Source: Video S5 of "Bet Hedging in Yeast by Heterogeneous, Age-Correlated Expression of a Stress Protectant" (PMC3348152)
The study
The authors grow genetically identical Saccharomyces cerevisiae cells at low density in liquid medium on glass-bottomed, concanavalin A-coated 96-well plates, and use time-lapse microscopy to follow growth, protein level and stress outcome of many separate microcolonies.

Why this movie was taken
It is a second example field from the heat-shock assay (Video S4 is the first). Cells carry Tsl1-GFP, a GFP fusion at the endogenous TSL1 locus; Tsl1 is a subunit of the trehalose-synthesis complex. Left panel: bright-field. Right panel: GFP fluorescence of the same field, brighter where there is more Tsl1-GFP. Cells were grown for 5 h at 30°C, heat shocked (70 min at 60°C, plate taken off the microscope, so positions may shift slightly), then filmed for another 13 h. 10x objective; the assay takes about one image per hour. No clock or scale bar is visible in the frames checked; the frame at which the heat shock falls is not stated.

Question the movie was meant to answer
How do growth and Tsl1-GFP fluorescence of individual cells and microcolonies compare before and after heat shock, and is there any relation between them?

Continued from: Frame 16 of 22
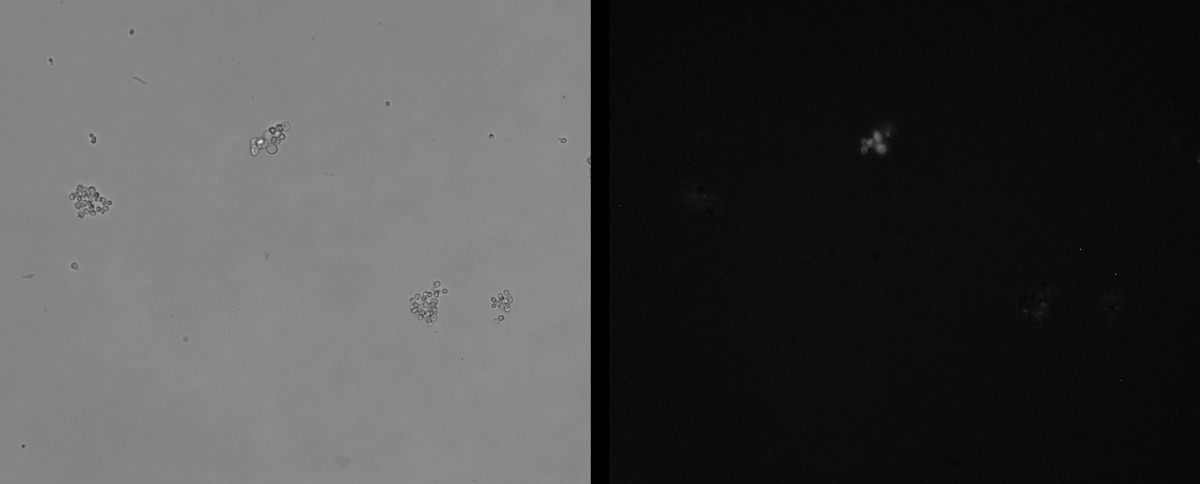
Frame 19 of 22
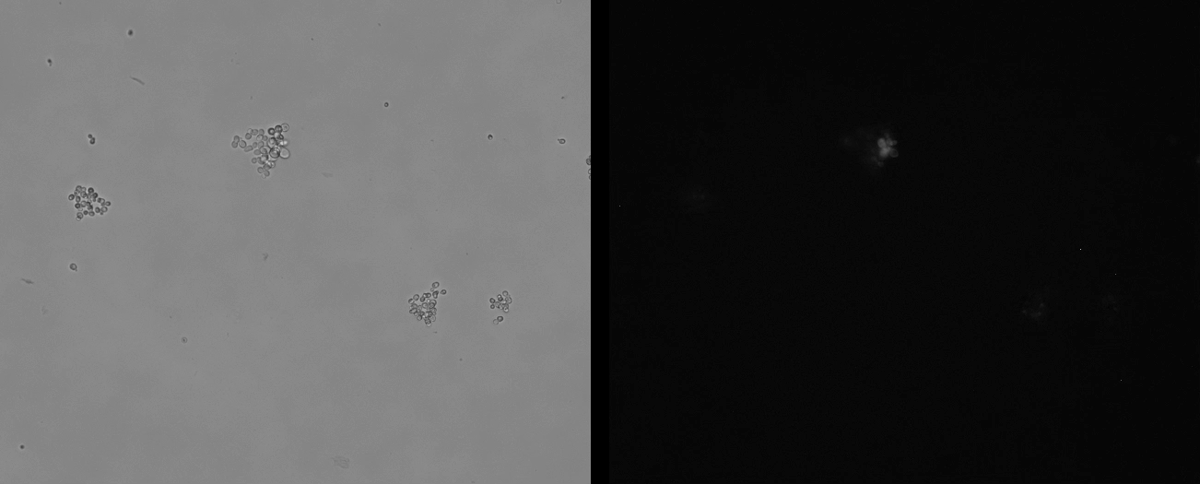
The survivors have returned to rapid proliferation: the Tsl1-rich clone, still compact about two hours ago, now spreads as a fan of roughly 25 visible cells beside a stacked core. This confirms the second generation I suspected, and with it a repeated cell cycle. The outward burst over the last two images probably exaggerates the rate, because stacked cells are settling into view.

The newest cells, small, pale and often budded, carry only faint Tsl1-GFP, whereas the larger cells at the clone's core stay bright. Because both sit in one image, overall flicker cannot explain this contrast, though thickness and focus may enlarge it. Over the last two hours the clone's visible area doubles while its total Tsl1-GFP hardly rises, so the fan mostly dilutes inherited protein; renewed PKA signalling probably keeps TSL1 transcription low in these cells. High Tsl1 thus looks like a reversible state rather than a heritable mutation. A few core cells shone much more strongly one image earlier, so their exact level depends on focus and overall brightness.

In the close-up, the once-fast colony keeps its roughly two dozen cells, and the other two low-Tsl1 colonies do not bud. At the far edge, several cells of the other fast colony have become darker and smaller, as collapsing dead cells would. Some eleven hours after heating, death is the likeliest explanation, though no viability marker tests it.

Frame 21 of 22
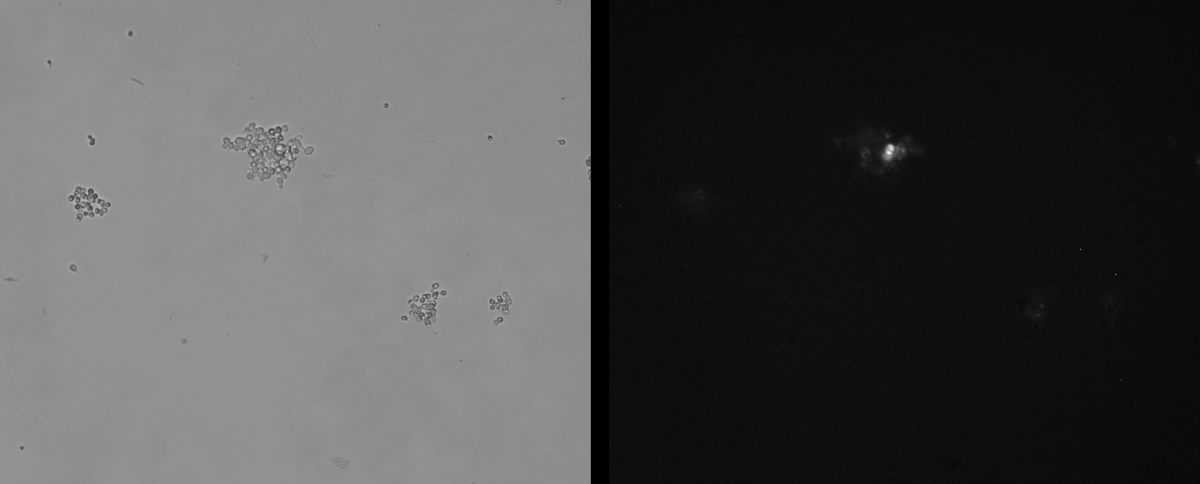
The surviving clone keeps proliferating fast: its fan fills into a broad colony of roughly 50 visible cells, about 1.7 times its area two hours earlier. That is close to the pace of the low-Tsl1 clones before heating, although settling from the stack may add to it. The descendants therefore show no obvious lasting growth penalty.

Most of the spreading cells carry faint Tsl1-GFP, which supports dilution with low expression in each cell. Two touching bodies in the core stand out far above their neighbours. The background rise alone cannot explain such a local difference, and two adjoining core cells were already the brightest an hour ago. They are probably larger, older cells that divide little and keep or make Tsl1, so high and low states could coexist, but the core is stacked there and overlap or focus could produce much of the brightness. The clone's total Tsl1-GFP is now about twice that of the small budding group five hours ago at similar background, so synthesis has not stopped; it is slower than the spread in area.

The low-Tsl1 colonies still do not bud. The larger one gains a dark, full-sized cell at its edge within one image, too abruptly for growth, so it probably drifted in or came loose from the group. The pale, swollen sibling at the edge of the surviving clone shrinks abruptly, so arrested siblings there are probably dead too.

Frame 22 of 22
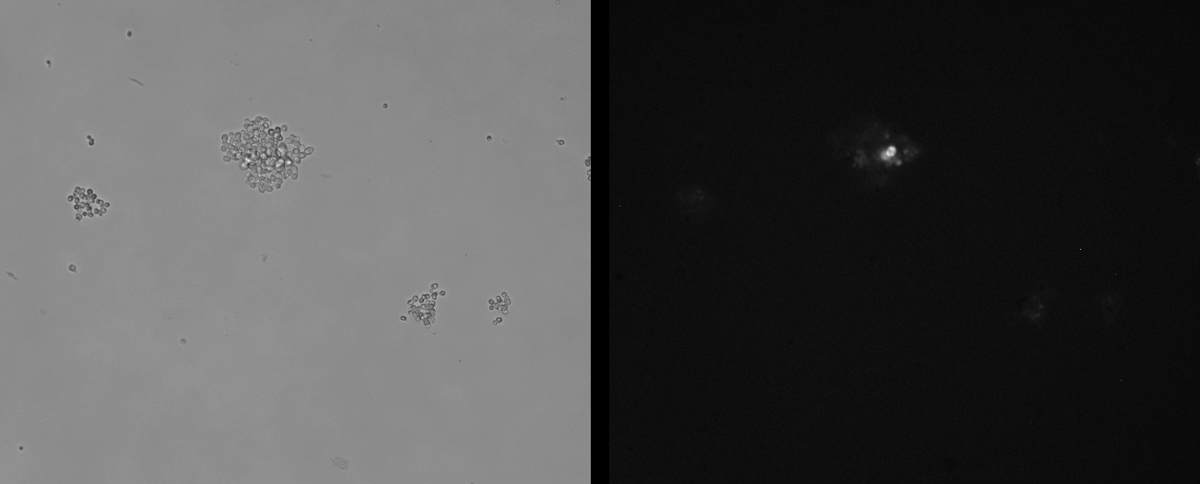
The surviving clone ends the movie in full proliferation: its gaps fill with pale, often budded cells, taking it from roughly 50 to perhaps 80 visible cells, though the crowded centre makes counting unreliable. Its visible area grew about fivefold in the last five hours, against twofold in the five before heating, so the descendants of the slow clone now grow as fast as the low-Tsl1 clones once did, though unstacking adds to the figure. Most remain faint in Tsl1-GFP. Since the early budding stage six hours ago, total signal has risen less than threefold and area nearly fivefold, so Tsl1 is still being made, but too slowly to keep up with division.

The two touching bright bodies persist in the core, so a momentary focus change is a less likely explanation. They are probably older, slowly dividing or arrested cells retaining or making Tsl1, but overlap is still possible and their viability is unknown.

The close-up low-Tsl1 colony keeps the same cells and the other two do not bud, so about 13 hours after heating, death remains most likely. Their faint haze is stronger than just after heating and is probably autofluorescence of dead cells.

Thus slower growth and higher Tsl1 beforehand accompanied survival, both between clones and, for Tsl1, within one. Four clones cannot show whether Tsl1 itself, trehalose or a broader stress-ready state protected them.

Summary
Each budding yeast cell founds a microcolony whose growth rate and Tsl1 level can be followed together. Over the first 5 h at 30°C (frames 1–6), three clones grew about four- to sixfold in area, to roughly 10 to over 20 cells, with Tsl1-GFP near background. A fourth only doubled, from three to about eight cells, while its total Tsl1-GFP rose more than tenfold before any heating, so it was making the protein and not just diluting it less. The 60°C shock itself is unseen (frame 7). Afterwards budding stopped everywhere, and the signal stayed strong in one pair of cells in the Tsl1-rich clone. That pair brightened relative to its siblings (frames 8–13) and enlarged (by frame 13), and about six hours after heating one of the two budded (frame 14). Its clone then proliferated to perhaps 80 mostly dim cells by about 13 h (frame 22), while the other three never resumed budding and some of their cells shrank and darkened. Slow growth with weaker PKA and more active Msn2 signalling, known from other work to raise TSL1 (PMC6241136), could explain the initial state. Repair and refolding probably filled the lag. Neither process was observed.

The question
The movie answers partly. Before shock, the slowest of the four growing clones was the Tsl1-rich one, an inverse relation (frames 1–6). After shock the ranking reversed: this clone alone regrew, while the faster, low-Tsl1 clones stayed arrested (frames 9, 16, 22). Within it, regrowth began at the bright pair (frames 13–16), and its fast-dividing descendants were mostly dim (frames 19–22), again inverse. Between clones, growth and Tsl1 predicted the same survivor, so this field cannot separate them; inert small bodies were dark. The companion field, Video S4, looks alike: a small, bright, slow clone regrew while the larger dim colonies did not. With one surviving clone here and no viability marker, the movie shows association. In other work a *tsl1* deletion survives acute heat poorly, yet grows normally (PMC6241136).

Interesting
1. Siblings in the Tsl1-rich clone differed in Tsl1 and apparently in fate (frames 6–16). Tsl1 state may switch within a few generations, or follow mother age. The brightness difference is fairly sure; sibling death is likely, since one pale sibling shrank abruptly (frame 21), but unproven. Test with lineage tracking, bud-scar staining and propidium iodide at higher magnification.

2. Descendants of survivors were mostly dim and grew about 1.7-fold in area in two hours (frames 19–21), suggesting a reversible protected state rather than a mutation. Total Tsl1 still rose, but less than area. Unheated Tsl1-rich cells in Video S3 also give dim, fast-growing progeny, so the switch does not need heat. I am moderately sure, because stacking affects counts and brightness. Test by shocking the regrown clone again: renewed sensitivity would support reversibility. Measuring trehalose in *tsl1Δ* and *tps1Δ* strains would test whether the sugar itself protects.

3. Two core bodies ended far brighter than their neighbours (frames 21–22), and adjoining core cells were already the brightest in frames 17–20. They may be old or arrested cells retaining or making Tsl1, so high and low states could coexist. Confidence is moderate to low, since overlap could add brightness. Test with confocal imaging, microfluidic mother tracking and a TSL1 transcription or Msn2-localisation reporter.

